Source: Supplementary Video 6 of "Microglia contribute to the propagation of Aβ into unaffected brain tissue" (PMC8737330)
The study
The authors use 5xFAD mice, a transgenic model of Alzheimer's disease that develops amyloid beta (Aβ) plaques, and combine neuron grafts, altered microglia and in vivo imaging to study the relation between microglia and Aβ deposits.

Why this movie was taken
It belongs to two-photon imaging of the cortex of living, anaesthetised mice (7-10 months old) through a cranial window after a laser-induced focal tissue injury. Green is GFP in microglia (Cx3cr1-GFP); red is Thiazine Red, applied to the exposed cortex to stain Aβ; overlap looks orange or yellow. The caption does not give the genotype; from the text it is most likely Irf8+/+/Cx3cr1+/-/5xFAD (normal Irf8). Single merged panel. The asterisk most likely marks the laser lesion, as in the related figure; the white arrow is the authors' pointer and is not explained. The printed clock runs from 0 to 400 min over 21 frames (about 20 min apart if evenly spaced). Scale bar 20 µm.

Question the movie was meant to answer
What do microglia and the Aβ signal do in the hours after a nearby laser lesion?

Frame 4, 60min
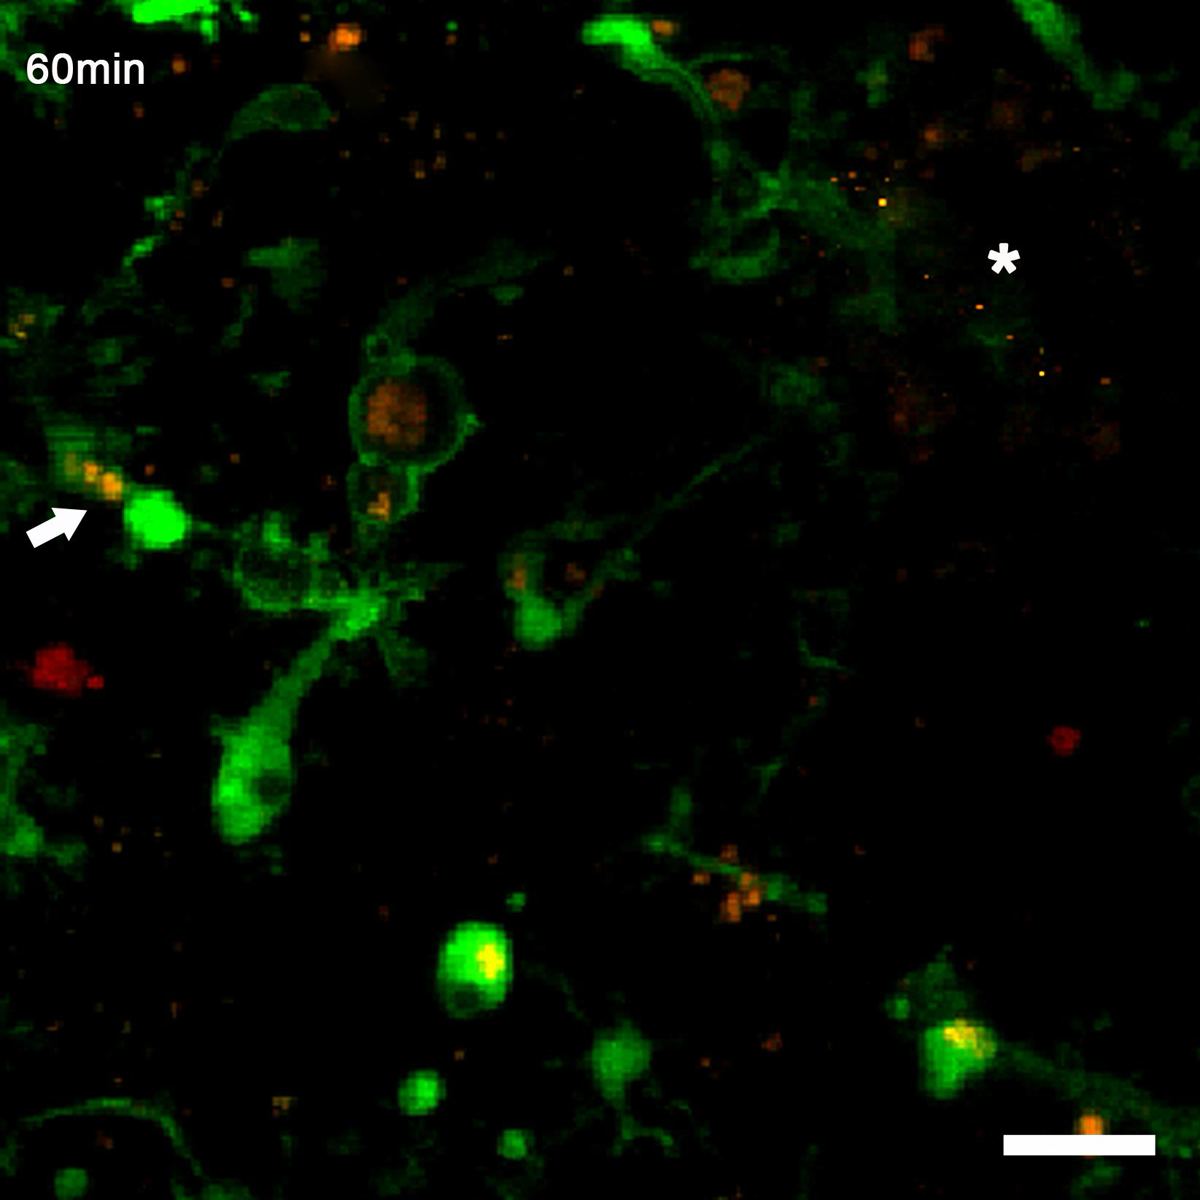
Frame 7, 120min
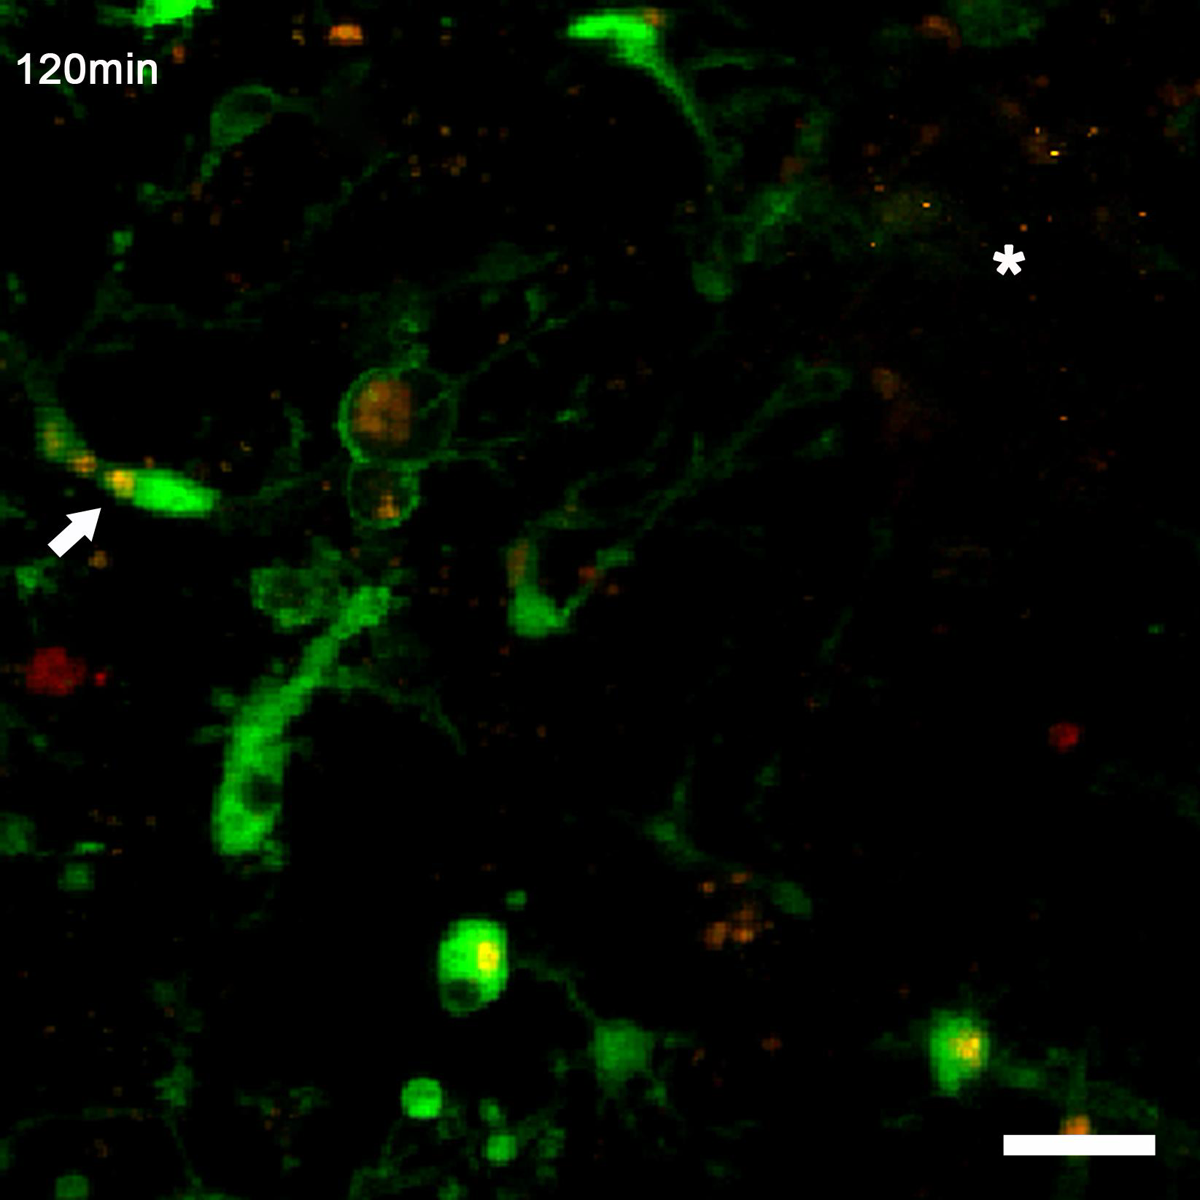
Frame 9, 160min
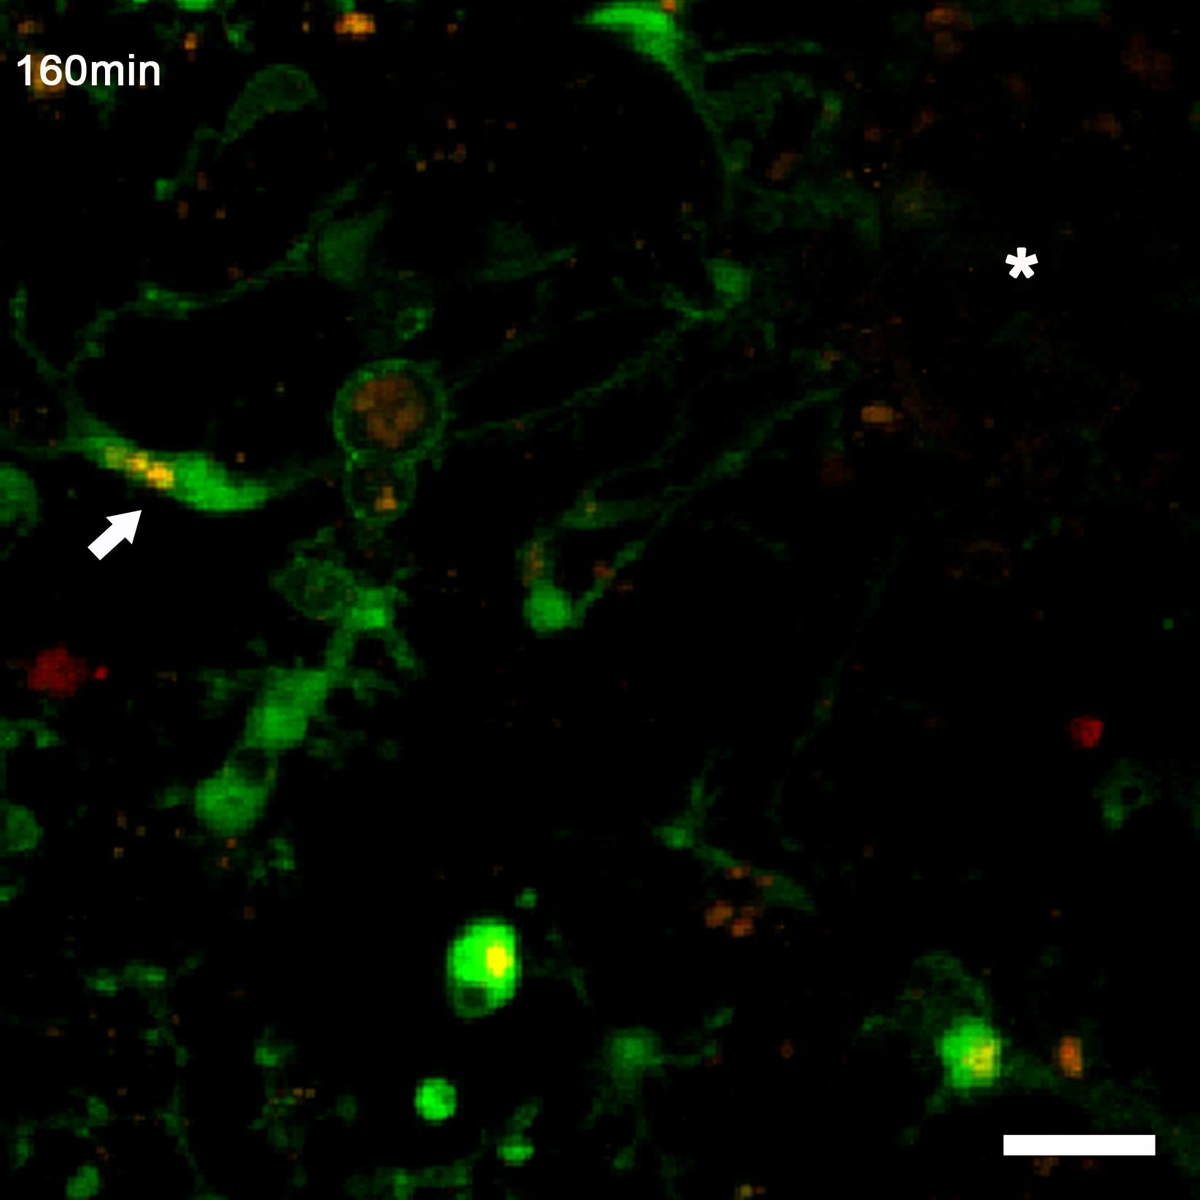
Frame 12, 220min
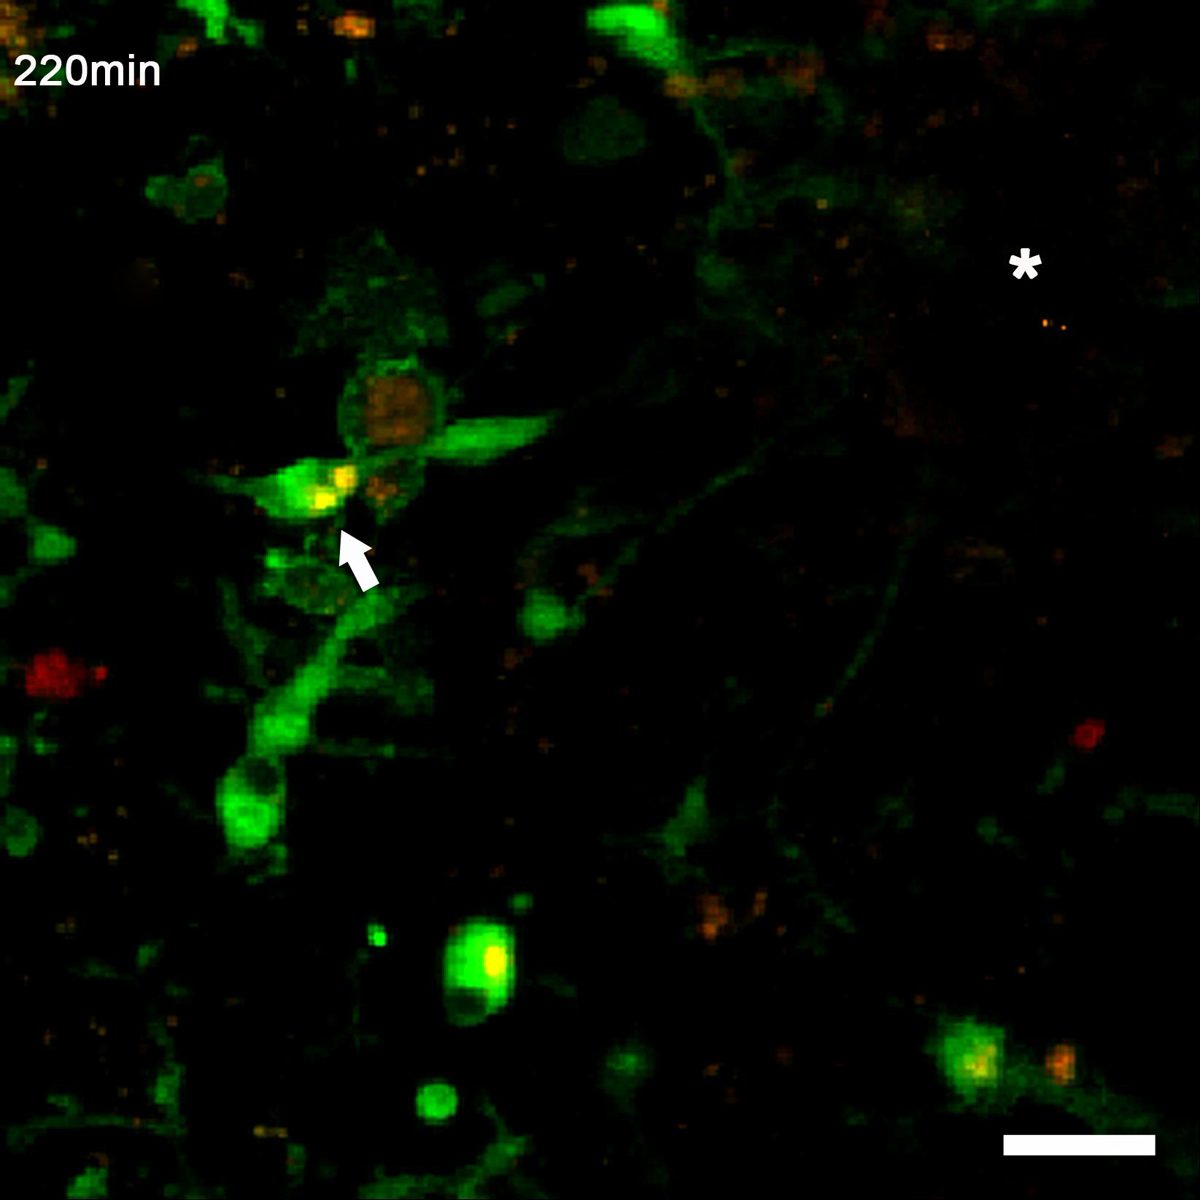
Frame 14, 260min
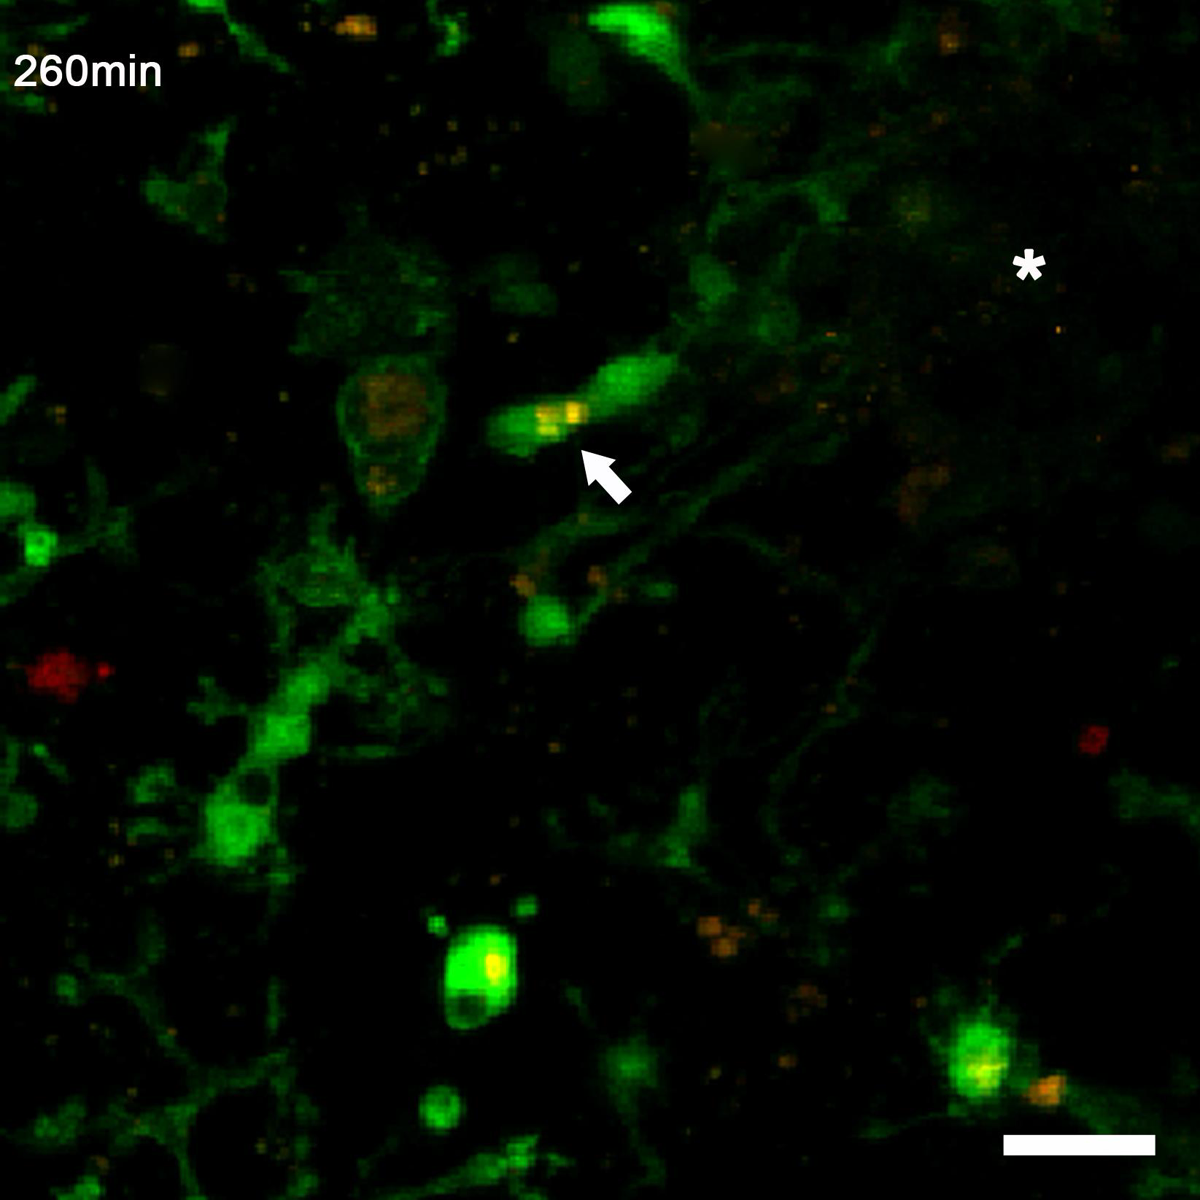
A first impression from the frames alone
A cargo-bearing microglion makes a fast two-lobed stride within hours of injury. Seen: the soma rounds and elongates over about 80-160 min. Between 180 and 260 min the cell stretches into a front lobe and a loaded rear lobe joined by a thin bridge, and by 300 min it is one compact soma again. The Thiazine Red-positive inclusions stay together and cover roughly 75 µm while free deposits stay put. Known: microglial process responses take minutes, while soma migration is usually slow and delayed. Inference: the load travels inside or attached to the cell, and movement comes in bursts that sparse sampling would average away. Lesion attraction is not proven without a control, and the load could be lipofuscin.

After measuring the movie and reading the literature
Loaded microglia stretches, then hauls its cargo
In one cell in one movie of a wounded Alzheimer-model mouse brain, what looks like a single immune cell moves a swollen front ahead and then pulls its loaded rear about 60 µm in 80 minutes, though two cells moving in file cannot be excluded.

First, what could not be tested: without the raw stack or a nuclear label, one cell cannot be told for certain from two, and without an unlesioned control, attraction to the wound is unproven. The two-lobed stride was seen in 1 of 3 arrowed loaded cells that moved, and in 0 of 2 in the companion movie.

The arrowed cell does what the first reader described. For 160 min its red inclusions hardly move, lying in a short process behind a rounded, then elongating soma. From 160 to 200 min the front slides about 24 µm ahead while the inclusions advance about 8 µm; the distance from cargo to front edge doubles from 15 to 31 µm. Two swollen bodies joined by a thin strand straddle the ringed object. From 200 to 280 min the loaded rear covers about 61 µm in four 14-17 µm steps, and by 300 min there is one compact body. Net cargo displacement is about 74 µm. Drift is small and a nearby deposit stays put.

The simplest biology is one polarised cell: its rear branches vanish as the rear body fills, the strand is continuous, and the gap opens and closes smoothly. The serious rival is two cells in file, which Video 5 shows. Bright area nearly doubles during the stride and then falls by more than half, a dim second cell touches the rear process at 180 min, and the brightest body switches from front to rear. Brightness bookkeeping cannot decide: GFP and cargo peak together, but the ratio is off in frames 1 and 3 and the references are unstable. I put one cell at about 65%.

Speed holds better, because the cargo itself is tracked. In Video 5 a loaded cell moves at about 33 µm/h by the authors' arrow, but as a single spindle, steadily, cargo in front. Fast loaded movement was thus seen in 2 of 2 cells measured, both chosen by the authors; other loaded cells in Video 6 appear to stay still. 'Bursts' is too strong: one run was seen.

The source paper reports that microglia carry Aβ to the lesion, and counts cells and Aβ there, without single-cell tracks or shapes. The extend, thicken, catch-up sequence is known around laser microbleeds at 0.5-2 µm/h; laser-lesion averages are near 3 µm/h. What is left as new is one example with unusual speed and shape. Cell origin, Aβ versus lipofuscin, and mechanism remain open.

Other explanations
1. Two microglia in file, the follower carrying the cargo (about 30%). For: Video 5 f3-7 shows an unloaded cell followed on the same track by the loaded one; a dim second cell appears at upper left in Video 6 f10; area doubles, then more than halves; the Video 6 caption says 'microglia', Video 5 'a microglial cell'. Against: no second soma before f10; rear lobe and dim cell coexist in f10; smooth recoil; one body at the end.
2. Depth change mimicking travel (about 3%). Could alter brightness and area, but not give a 74 µm path with cohesive cargo.
3. Drift or splice (under 1%). Drift small, neighbours stay put; no repeated frame.
4. Incomplete cell division (about 1%). Two lobes and a bridge, but they rejoin.
Separate questions: incoming GFP-positive monocyte or macrophage rather than resident microglion (about 15%; dura removed; the branched start argues against it; no marker). Cargo Aβ or lipofuscin: untestable with one red band.

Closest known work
Nearest: PMC6019563 (Stroke 2018; opened): in vivo Cx3cr1-GFP/+ mice, laser microhaemorrhage. Processes extend to the lesion, thicken, and the cell body follows, 'catching up'; begins within hours within 100 µm; 0.5-2 µm/h, up to 40 µm. Same: extend, thicken, catch up. Left as new: two lobes with cargo in the rear (1 cell), and about 46 µm/h over 80 min.
PMC13476746 (Glia 2026; opened): laser lesion, 4-6 h sampling, leading process within hours, mean 3.1 µm/h, remote cells start at about 8 h. Averages over long sparse sampling are not directly comparable with one chosen run.
PMC8737330 (source; opened): cargo transport itself.
PMC3398896 (slice culture, 20 min sampling; passages): migration to injured layer; no such shape in passages read.
PMC8732885 (embryonic microglia review; passages): nothing relevant found.
PMC7490296, PMC5331215 (saltatory or two-stroke neuronal migration) and PMC9674339 (zebrafish microglia): abstracts only.

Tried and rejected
GFP conservation as a two-cell test: inconclusive (unstable references, outlier ratios in f1 and f3). Drift: rejected.
Against generality: Video 5's first loaded cell moves about 67 µm in 120 min by arrow position (about 33 µm/h), in every interval, as one spindle with cargo ahead of the soma; its second loaded cell arrives as one body with cargo behind. So cargo lag and lobes are not a rule. By eye in the supplied sheets, at least two other yellow-loaded cells in Video 6 stay put for 400 min (not tracked).
Video 3: most peaks move a few pixels, a few jump up to 25 px (possible mislinks); a new bright body is present by f3. Not a clean control.
Not run: Videos 1, 2, 4.

